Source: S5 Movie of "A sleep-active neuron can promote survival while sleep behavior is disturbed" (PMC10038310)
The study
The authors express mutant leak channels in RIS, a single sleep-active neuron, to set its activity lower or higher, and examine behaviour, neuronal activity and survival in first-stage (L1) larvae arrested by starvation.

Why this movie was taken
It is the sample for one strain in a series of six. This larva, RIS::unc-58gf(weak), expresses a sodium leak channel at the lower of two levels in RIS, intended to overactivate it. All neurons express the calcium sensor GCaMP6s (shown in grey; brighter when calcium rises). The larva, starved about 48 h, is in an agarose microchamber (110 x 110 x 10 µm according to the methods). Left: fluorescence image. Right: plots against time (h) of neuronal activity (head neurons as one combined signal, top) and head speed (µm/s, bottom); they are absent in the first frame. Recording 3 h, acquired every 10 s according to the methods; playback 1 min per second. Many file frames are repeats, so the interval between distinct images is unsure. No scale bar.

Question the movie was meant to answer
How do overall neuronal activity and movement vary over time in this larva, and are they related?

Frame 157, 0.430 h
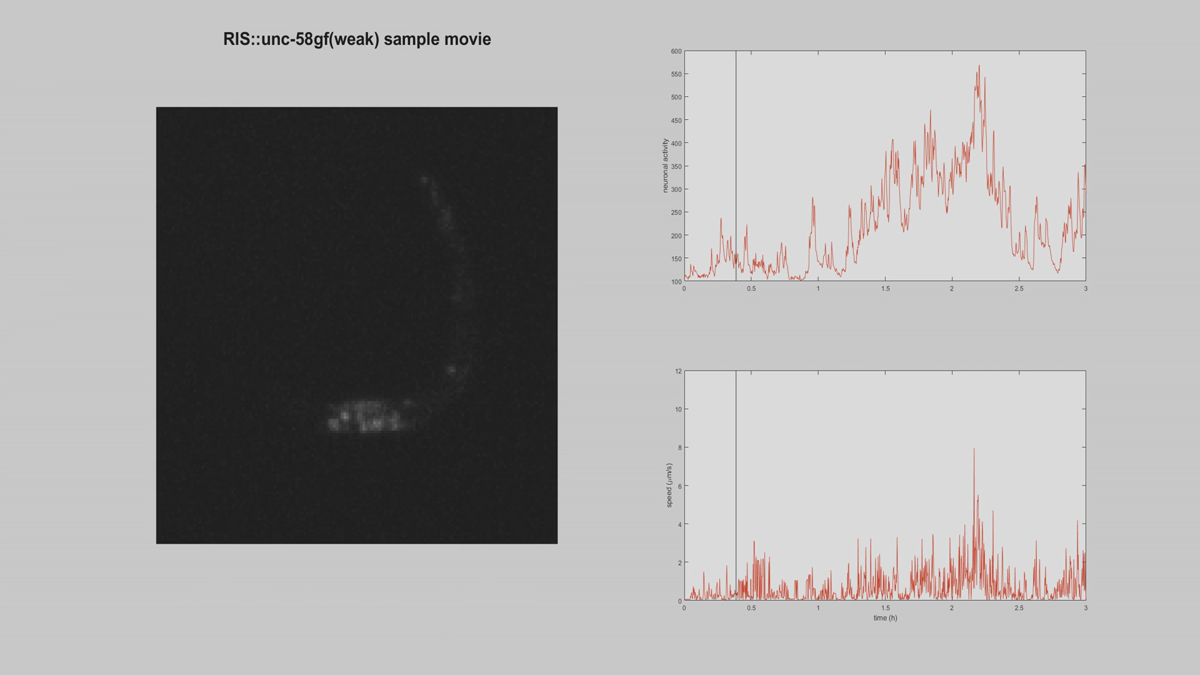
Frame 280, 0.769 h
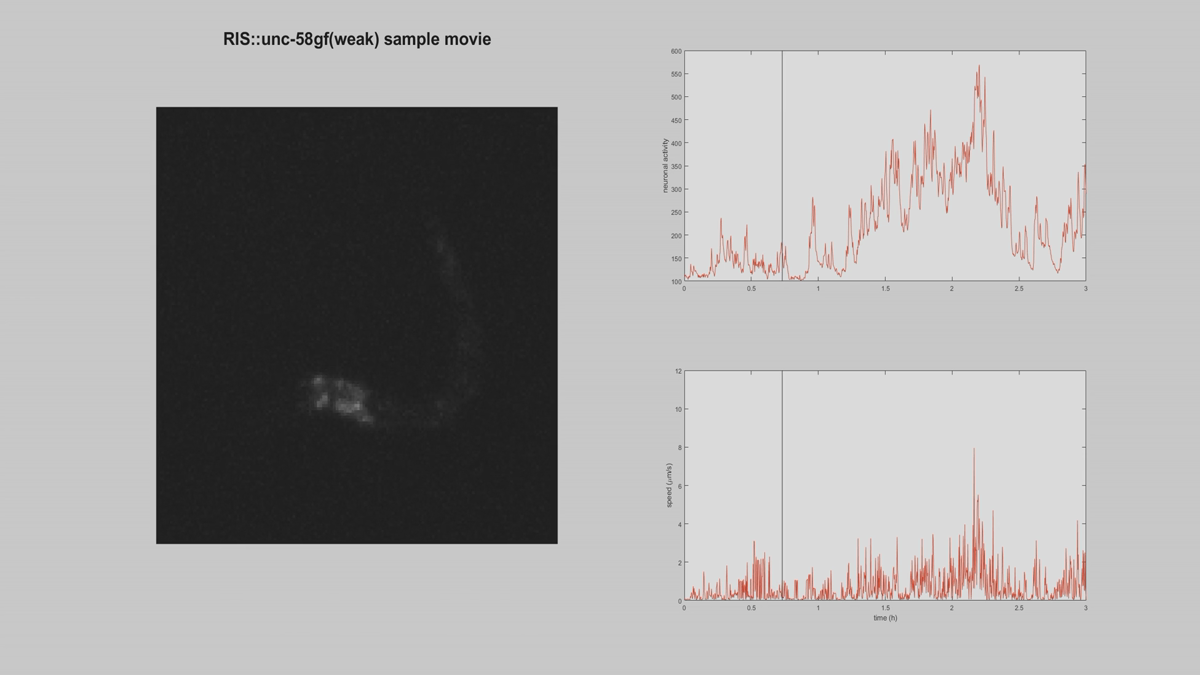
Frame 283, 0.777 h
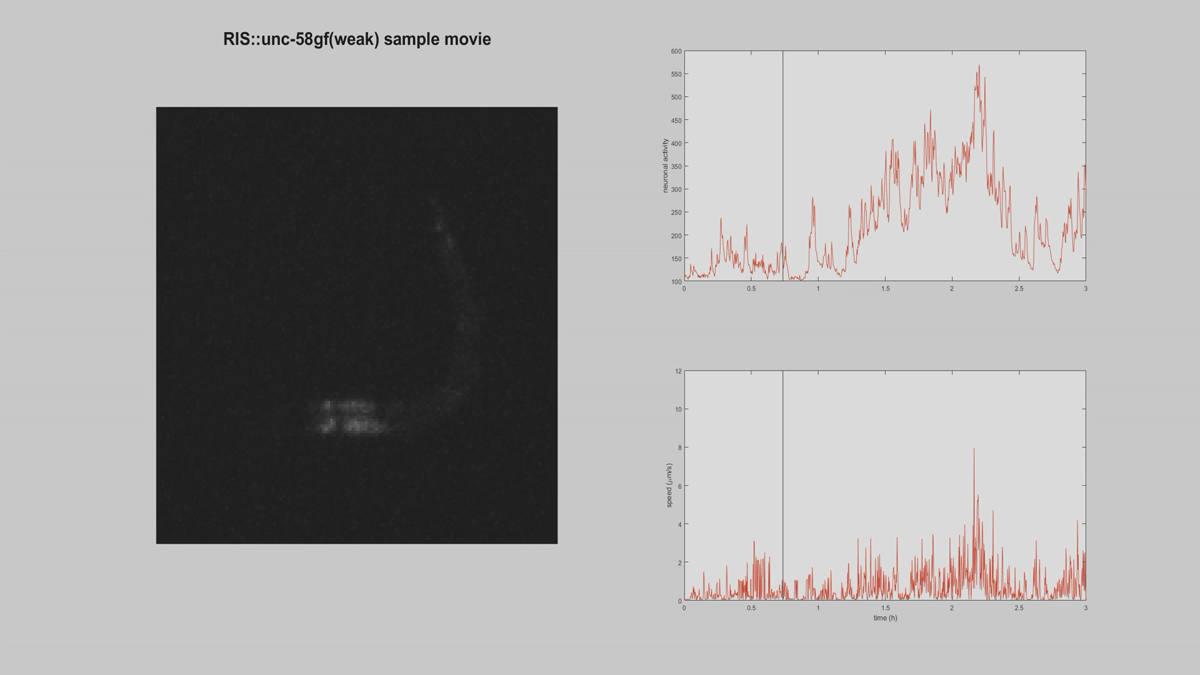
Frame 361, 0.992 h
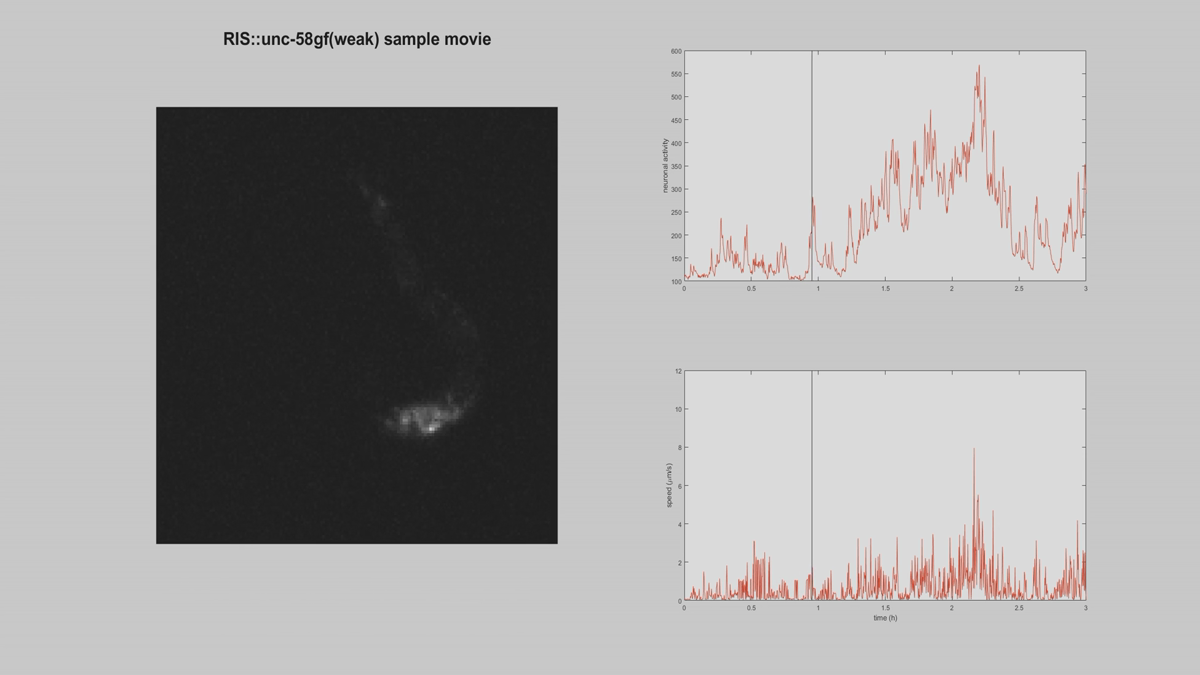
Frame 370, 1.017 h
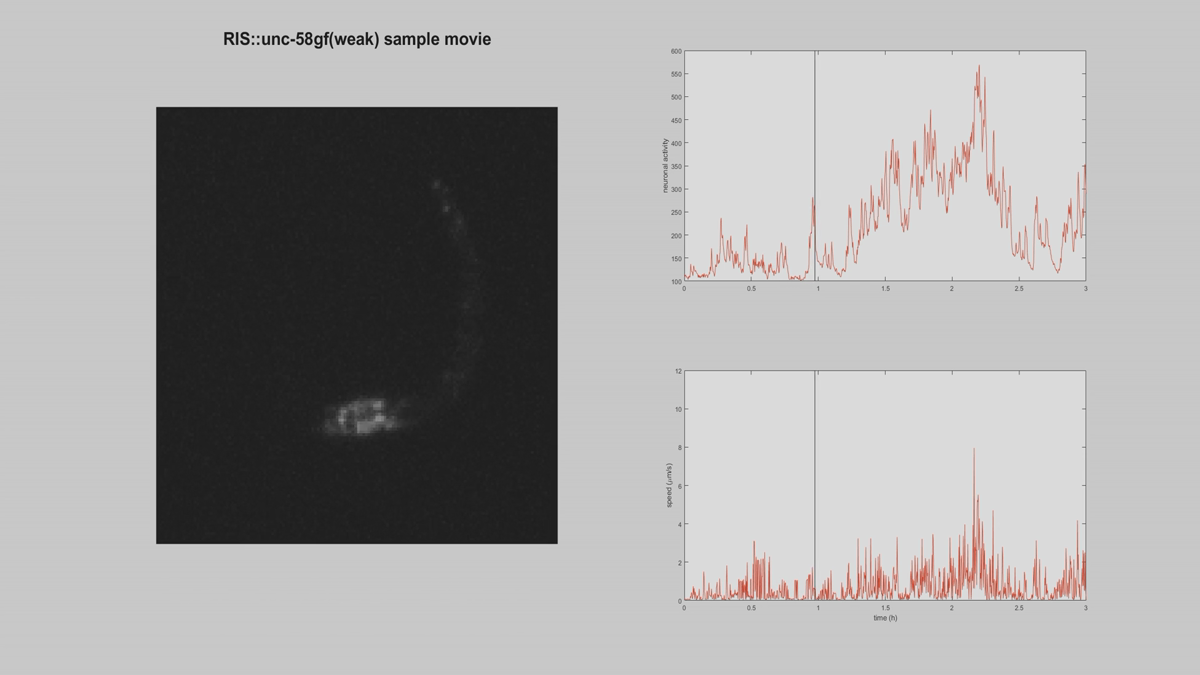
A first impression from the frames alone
A roughly 18 min surge rhythm may continue through the long waking period, with only the trough depth changed. The main surges on the trace lie near 0.27, 0.46, 0.7, 0.95, 1.23, 1.56, 1.84, 2.19, 2.63 and 2.94 h. Intervals are about 0.2 to 0.45 h, on average about 0.3 h. The hour of sustained activity can therefore be read as three or four cycles whose troughs (about 1.65 and 1.96 h) stop well above the sleep floor, instead of one continuous waking bout. The notes report that the wild-type sample cycles about every twenty minutes. A guess follows: the surge timer is intact in this larva, and what fails for a while is the drop into quiescence, the step RIS is known to promote. Choosing main peaks is partly subjective, because smaller surges lie between them (for example 1.05, 1.10 and 1.30 h).

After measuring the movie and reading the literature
No clear brain rhythm during the waking hour
In one starved worm larva, brain activity rose and fell irregularly during a long waking spell with no detectable 18-minute rhythm, and in the deepest dip the head paused while the tail mostly kept moving, which looks like a waking pause more than failed sleep.

The first reader proposed that an 18 min surge rhythm runs on through this larva's waking period and that only the drop into quiescence fails. Settling that would need many larvae and RIS imaging, which the movies do not offer. What could be tested, a spectral peak above coloured noise, came out negative.

The surges and raised troughs themselves are real. Head brightness measured from the images follows the plotted trace (r = 0.94).

The rhythm is not detectable. Power between 14 and 23 min is 0.87 and 0.59 of red-noise expectation in the two readouts, while the same test readily finds wild-type cycling (3.7 and 3.3, p < 0.01). The waking window alone is also negative, though too short to weigh much. Peak counts run from 5 to 15 with smoothing, and spacing is no more regular than red noise in 9 of 10 settings. The listed intervals lengthen from 11 to 26 min, and an unlisted surge at 1.72 h is more prominent than two listed ones. Against this, a first fit of the plotted trace gave p = 0.02-0.04, not shared by the image readout. Simulated rhythms were usually found at 0.8-1.0 SD but in only about half of runs at 0.6 SD and a fifth at 0.4 SD, so a faint rhythm is not excluded.

I then asked whether the shallow troughs are failed sleep. Head signal follows movement (r = 0.83). At 1.97 h the head still moves. At 1.61-1.69 h the head is nearly still for 4.7 min with signal near 230, about twice rest level. For about one minute the whole body is still; afterwards the tail and body mostly move. This is 1 of 14 head stops in this movie, and 0 of 9 in wild type and 0 of 3 in egl-23gf(weak). The simplest reading is a waking pause. But that still minute, and a brief stop at 1.88-1.91 h with signal above 300, leave room for aborted sleep attempts.

The paper plots this trace in S5E Fig and leaves 1.25-2.45 h unshaded; its Methods score head speed, and I found no period analysis. The nearest literature is active versus quiet wakefulness with scale-free epochs in L4 larvae (PMC3699835).

I conclude, for this one larva, that irregular movement-linked activity in a single waking bout explains the trace (about 0.75). The absence of a detectable period is measured; the link to arousal and any role of RIS are inferred and untested. The head-still, tail-moving dip is an anecdote, useful only as a caution about scoring stillness from head speed.

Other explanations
1. Intact surge timer with failed descent into quiescence (the reader's idea). For: waking peaks near 1.56, 1.83 and 2.19 h are 16-21 min apart; excess power in one early fit of the plot. Against: no excess in the corrected fit or in image brightness, drifting intervals, an unlisted surge at 1.72 h. About 0.07.
2. Aborted or partial sleep in the dips. For: head still 4.7 min at 1.61-1.69 h, whole body still for about 1 min of it, signal falls to 219; brief stop at 1.88-1.91 h. Against: signal stays about twice the rest level, and body movement resumes within the dip. RIS is unseen, so this stays open. About 0.13.
3. Artefact of focus, posture or digitising. For: single focal plane, bending head, compressed video. Against: images and plot agree (r = 0.94), head and tail are visible in the dip, median background is constant. About 0.05. A head held against the chamber wall could explain why mainly the tail moves; not tested.

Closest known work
Nearest: PMC3699835 (opened in passages). L4 larvae switch between active wakefulness and quiet wakefulness, mainly dwelling, and active epochs last 1-100 min with power-law durations, not a period. Same: lulls in wakefulness without a clock. Differs: fed later larvae, no neural imaging. Left as new here: only an anecdote, one head-still, tail-moving dip with head signal about twice rest level.
PMC10038310 (source, opened): same trace, shown as one active stretch.
PMC6264389 (opened in passages): starved L1 sleep bouts, RIS active at onset, head-neuron activity falls; no surge clock in what I read.
PMC7252393 (opened): RIS-defective aptf-1 mutants keep moving the head while body bends stop; shows head and body stillness can separate, in the opposite direction.
PMC9189131 (opened in passages): alternating sleep and motion bouts in lethargus, ALA calcium follows prior motion.
PMC9448323 (opened in passages): RIS-driven embryonic rhythm of 25-50 s, far faster.
PMC6834590 (opened in passages): adult sleep bouts in microfluidics with whole-brain imaging.
PMC4273442 (not opened, abstract only): longer motion is followed by longer quiescence in lethargus.

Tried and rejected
The first spectral fit used all frequencies. The digitised plot has 400 columns resampled to 540 points and lacks fast noise, which I think biased the fit, so I refitted periods over 2.5 min; the image readout was negative both ways. egl-23gf(weak) has evenly spaced main peaks near 32 min (CV 0.08-0.10, p 0.01-0.02) at strong smoothing, but not at weaker smoothing nor as a significant spectral peak; with many tests I do not count it. Image brightness in egl-23gf(strong) did not follow its plot (r = -0.14), so only its plot is usable. I first read the 1.65 h dip as immobility with a raised neural floor, then as tail movement throughout; step-by-step values show about 1 min of stillness and then mostly movement.

